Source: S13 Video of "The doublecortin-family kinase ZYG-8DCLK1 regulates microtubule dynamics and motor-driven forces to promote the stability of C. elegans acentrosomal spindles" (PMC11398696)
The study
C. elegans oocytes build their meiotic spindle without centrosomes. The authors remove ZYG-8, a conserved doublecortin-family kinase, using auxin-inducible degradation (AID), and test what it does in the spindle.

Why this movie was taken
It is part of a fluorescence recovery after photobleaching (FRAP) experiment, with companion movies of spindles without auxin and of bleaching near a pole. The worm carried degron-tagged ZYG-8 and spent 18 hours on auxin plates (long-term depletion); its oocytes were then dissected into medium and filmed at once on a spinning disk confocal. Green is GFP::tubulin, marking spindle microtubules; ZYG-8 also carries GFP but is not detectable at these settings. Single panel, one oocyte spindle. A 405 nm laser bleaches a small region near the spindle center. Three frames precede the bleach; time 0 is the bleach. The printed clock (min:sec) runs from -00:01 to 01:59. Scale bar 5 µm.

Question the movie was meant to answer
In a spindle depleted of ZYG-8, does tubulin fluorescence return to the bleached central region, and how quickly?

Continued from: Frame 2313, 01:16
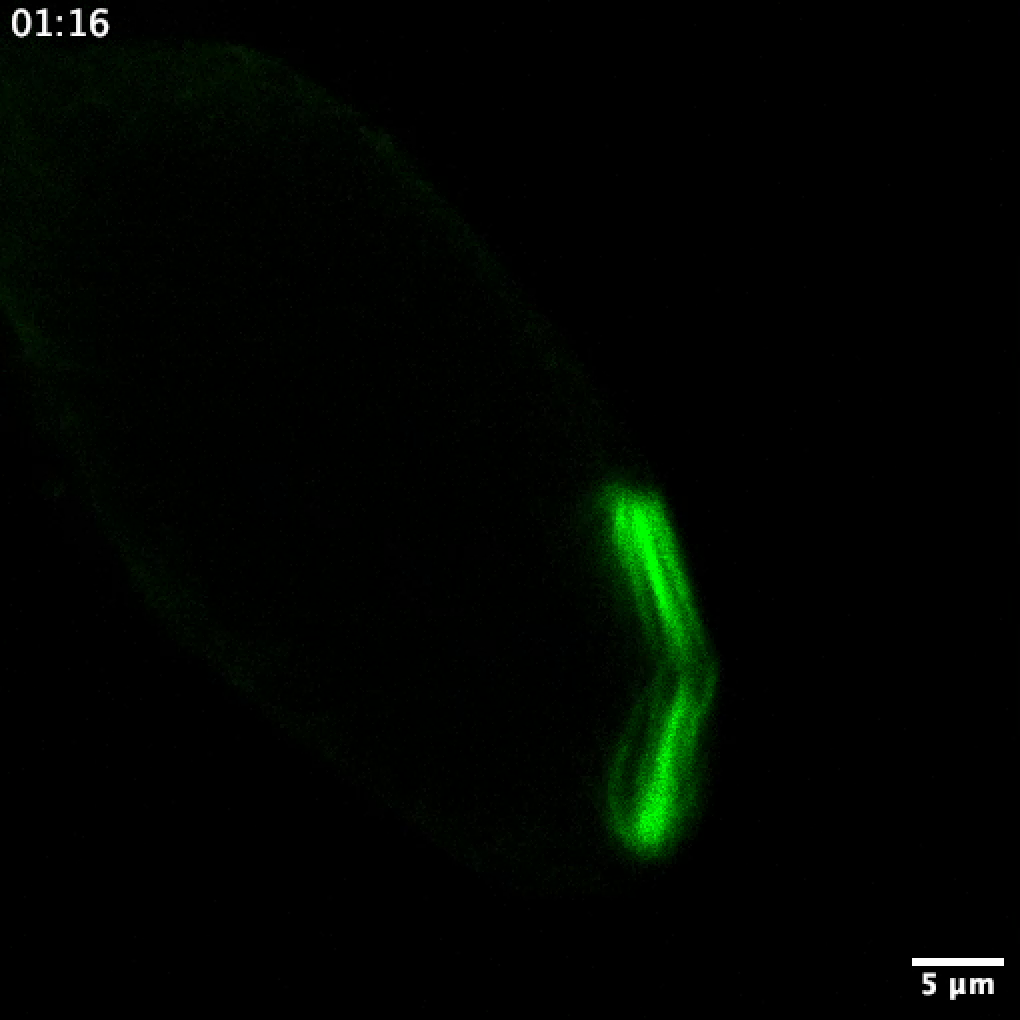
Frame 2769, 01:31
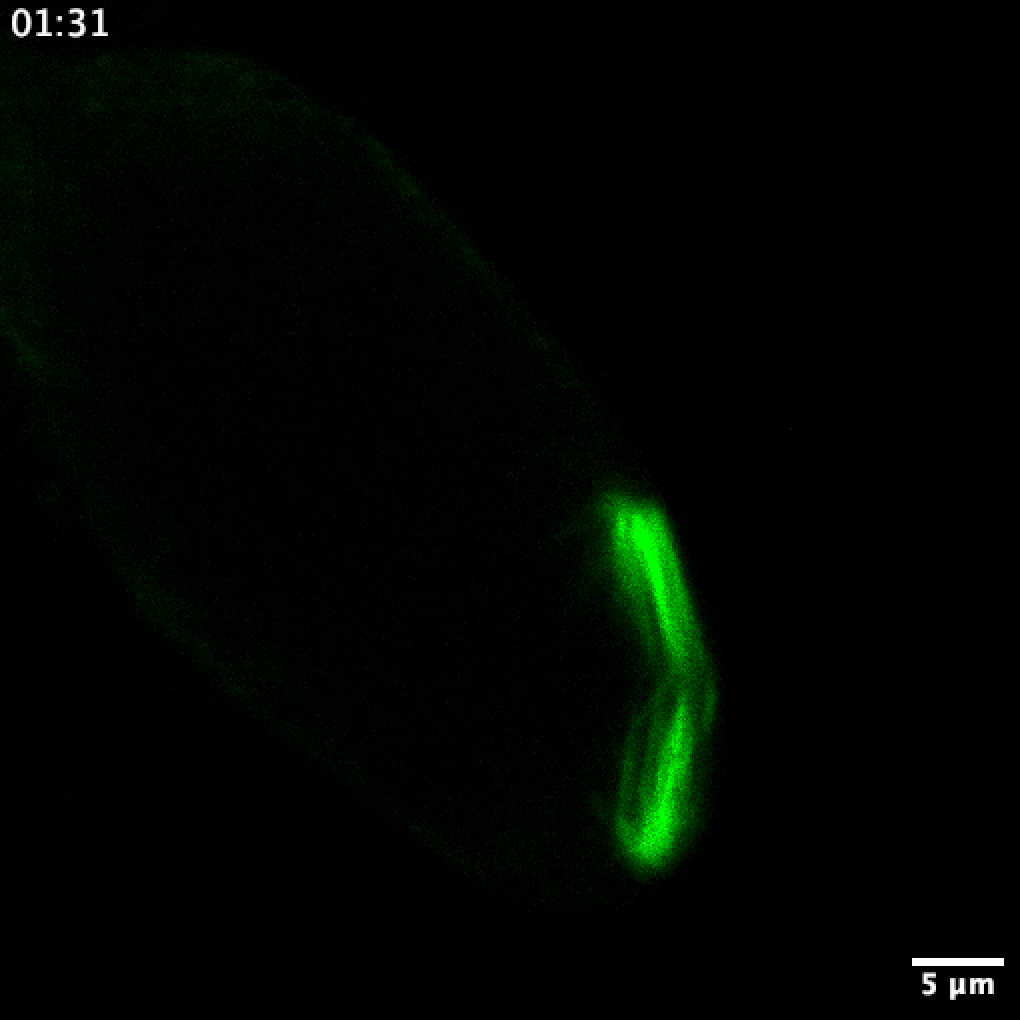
The spindle keeps lengthening slowly, by about 0.3 µm to 20 µm, while the bundles in the half-spindle nearer the oocyte tip draw slightly closer together and the hinge-like bend stops deepening. After about 1:23 the outer cytoplasmic-side arc flattens and brightens, and by 1:31 it runs as a straighter strand, up to about 0.4 µm nearer the main bundle toward the pole but barely closer at mid-half. So small a change could come from a buckled bundle relaxing or being pulled in by crosslinkers, but a slight roll through the focal plane could mimic it.

The whole oocyte drifts about 0.7 µm in the direction of its tip. The leading pole keeps up with it, while the trailing pole moves only about 0.4 µm, so the poles are separating and not only drifting. With the bend easing by a degree or two, some of the gain in straight-line length is unbending, but the length along the spindle also grows.

At the bend, the main bundles look dimmer and less continuous again, while the thin cortex-side bundle still carries GFP::tubulin around the outside. Since this junction has faded and returned before, defocus is more likely than polymer loss. No further recovery is evident relative to the half-spindles, consistent with a plateau.

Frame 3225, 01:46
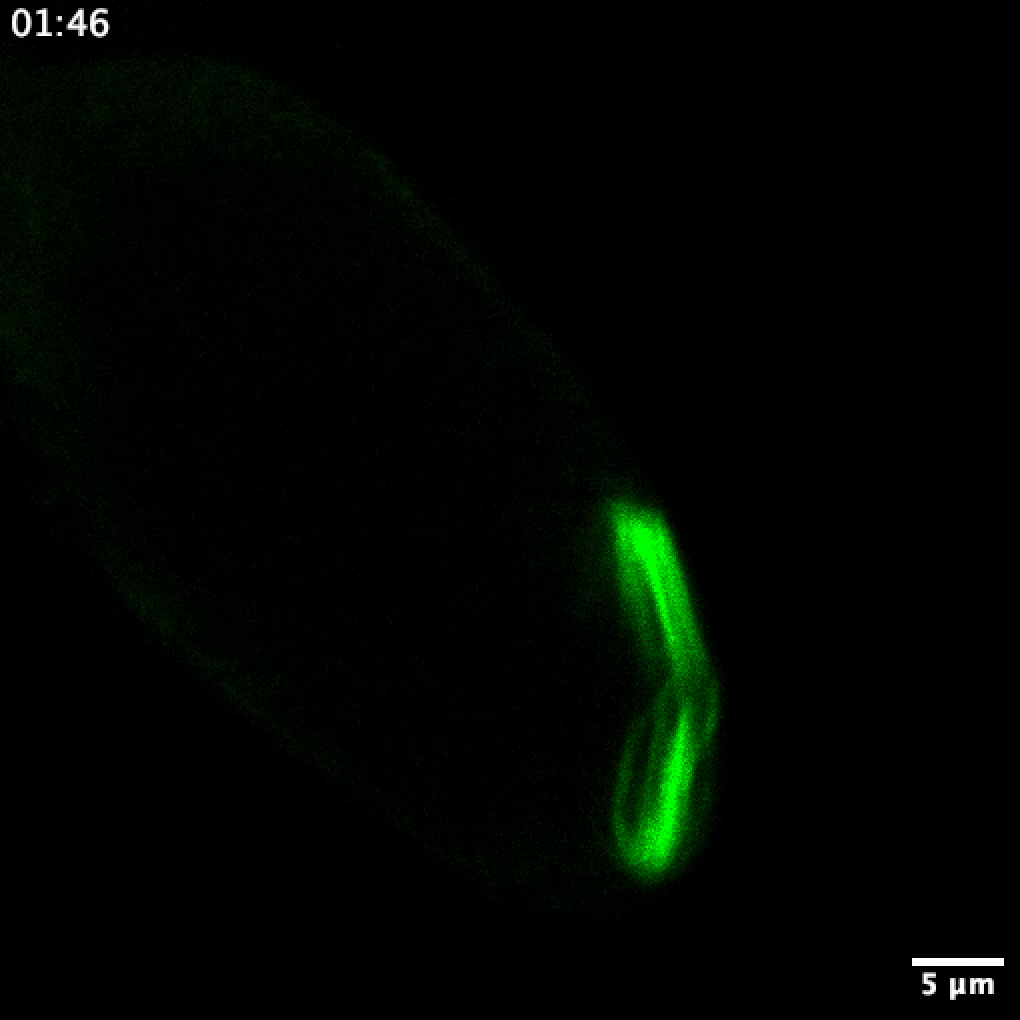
The spindle finishes its elongation in this interval, gaining about 0.2 µm by roughly 1:38 and then holding near 20.2 µm, while the bundles in the half nearer the oocyte tip splay slightly apart again. The outer cytoplasmic-side strand regains some bow, clearest after about 1:38, and now runs as a smooth arc from pole to bend, about 0.3 µm farther from the main bundle than at 1:31. A reversible change of this kind would fit flexible bundles held together at their ends but weakly crosslinked between them, yet it is small enough that a slight roll of the spindle could also produce it. It does argue against steady shortening or stable crosslinking having drawn the arc in.

Fine strands carrying GFP::tubulin are again traceable through the bend, and the cortex-side bundle still curves around it, which supports defocus as the cause of the earlier dimming. The hinge angle holds steady at a little over 30°, and in the last seconds both poles only drift with the oocyte. A halt in elongation while the bundles stay intact could mean that outward force is now balanced by the cortex at the ends or that little sliding overlap is left, but neither is tested here. The bleached center shows no further clear gain, so tubulin exchange there probably continues near steady state.

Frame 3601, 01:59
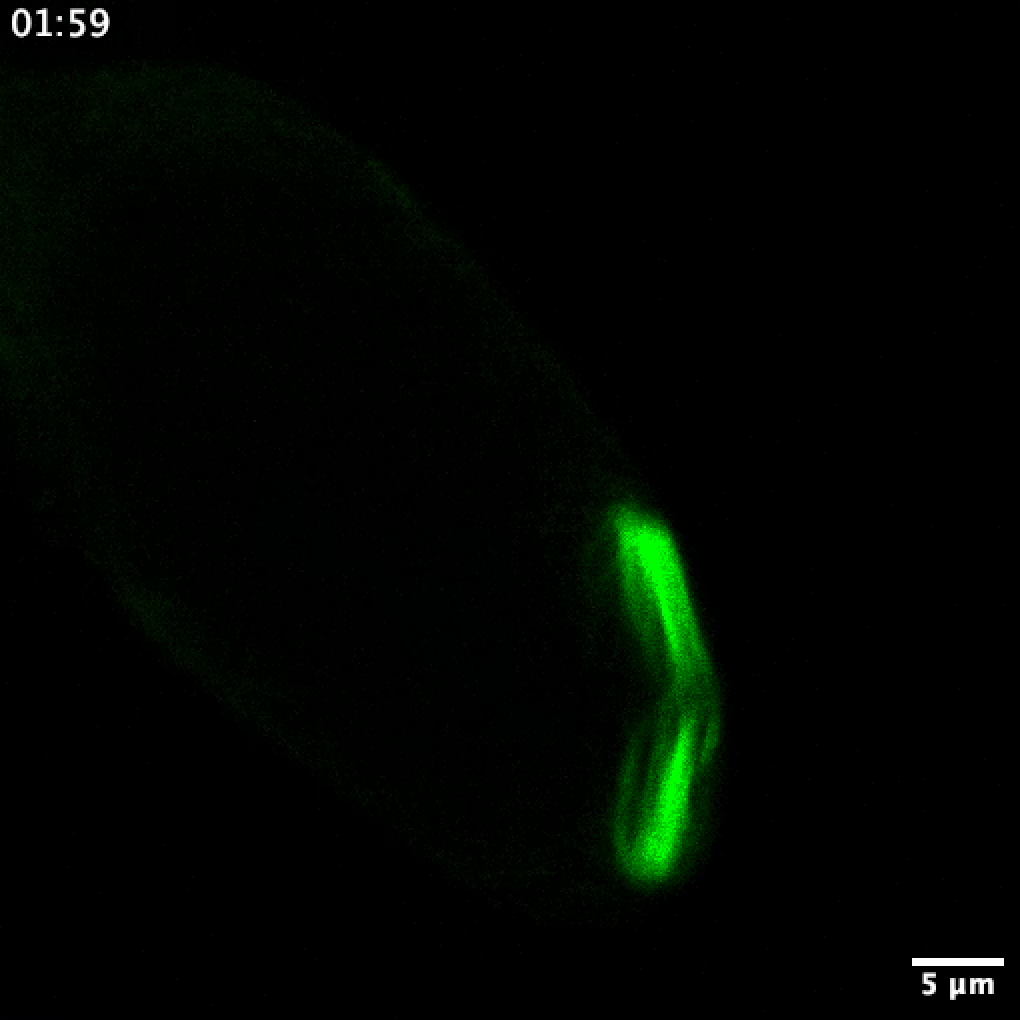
The spindle ends the interval much as it began, holding near 20.2 µm with its bundles still flexing but no further elongation, breakage or visible recovery at the center. In the half nearer the oocyte tip, the outer cytoplasmic-side arc loses a little of its bow from about 1:50, and its end near the bend fades, along with the strands crossing the bend. On the opposite side, the cortex-side bundle stands out as a separate strand beside the main one. Changes on both flanks together suggest a slight roll of the spindle or a focus shift, more than new polymer loss.

For the movie's question, GFP::tubulin rejoined the halves within about 15 s but recovered only part of the lost signal by then; it went on rising to about 45 s and stayed for the rest of the two minutes. Microtubules therefore still turn over on a scale of tens of seconds or less in this ZYG-8-depleted spindle, even though its shape is badly disturbed. Whether the rate is altered needs measured curves from many spindles against spindles without auxin.

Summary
This oocyte spindle is an acentrosomal array of short microtubules that exchange tubulin while crosslinkers and motors hold them in bundles. With ZYG-8 depleted, it is bipolar but overlong, with two dense half-spindles joined by a thin, bowed bridge. The bleach darkens about 5 µm of the bridge to about half its signal. GFP::tubulin is still dim there at about 2 s, forms strands by 7 s, rejoins the halves by 15 s and keeps rising to about 45 s, most simply through microtubules turning over and regrowing from the cytoplasmic pool. Meanwhile the bundles splay, bow and shift, and the bend deepens from about 25° to 35° by 1:16. A focus change at 0:57–1:00 and small rolls later account for most flickers at the bend.

Throughout, the poles separate. Length grows from about 17.4 to 20.2 µm, nearly steadily until about 1:38, then stops. The whole oocyte also drifts about 6 µm and carries the spindle with it, so most pole movement is drift; the elongation is the difference between the two poles.

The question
Yes, fluorescence returns, but it is less complete and less immediate than it looks. At 15 s the center, summed across the bridge and relative to the half-spindles, has regained about a quarter of what it lost (about 40% for the brightest bundles). By 45 s it levels off near three-quarters of its pre-bleach level: about half of the lost summed signal, more for the brightest bundles. The half-time to that plateau is roughly 10–20 s, depending on how the moving bridge is followed. The frames from the bleach to 0:45 show this best; brightening after 0:57 is mostly focus.

The companion spindle without auxin gives a similar half-time, about 11–19 s, but recovers to about 95% of its starting level. Published half-times are about 5 s at the center of normal metaphase spindles [PMC8225387] and about 15 s for tubulin at the poles [PMC9757581]. One spindle of each kind can't decide whether ZYG-8 loss slows turnover. The lower plateau here could reflect a more stable fraction, or a bridge that stretches, kinks and leaves focus. Drift-corrected curves from many spindles are needed.

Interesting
1. The spindle lengthens by almost 3 µm in under two minutes while bending, about 1.7 µm/min. The oocyte outline stretches far less, and the companion long-term depleted spindle bleached at its pole also lengthens (about 12.2 to 13.1 µm in a minute), while the midspindle FRAP control without auxin stays near 11 µm. Unrestrained outward sliding by KLP-18 or BMK-1 could do this; anaphase or tilt are alternatives. I am confident of the projected lengthening, but not of its cause. In anaphase, ZYG-8 loss slows elongation and BMK-1 helps limit it [PMC10775986], so stage matters. Tests: 3D pole tracking with labelled chromosomes, with and without BMK-1 activity.

2. Bundles remain recognizable for longer than tubulin takes to return. Crosslinkers may preserve bundle architecture while individual microtubules are replaced. Moderately sure, since bundles shift and blur and recovery is partial. Tests: photoactivated tubulin to measure microtubule lifetime and sliding, alongside FRAP of a crosslinker.

3. Strands in the half nearer the oocyte tip bow apart between pole and bend, and the thin middle acts as a hinge. In the companion metaphase-arrested oocyte put into auxin, the spindle also lengthens and its bundles curve apart, so this can happen without anaphase. Weak crosslinking under compression is one explanation; loss of the microtubule stiffening that ZYG-8 gives in the zygote [PMC13340844] is another. I am fairly sure of the splaying, but the later back-and-forth is only 0.2–0.4 µm and may be roll. Tests: fast z-stacks, laser cutting of single bundles to look for recoil or straightening, and imaging of midzone crosslinkers.

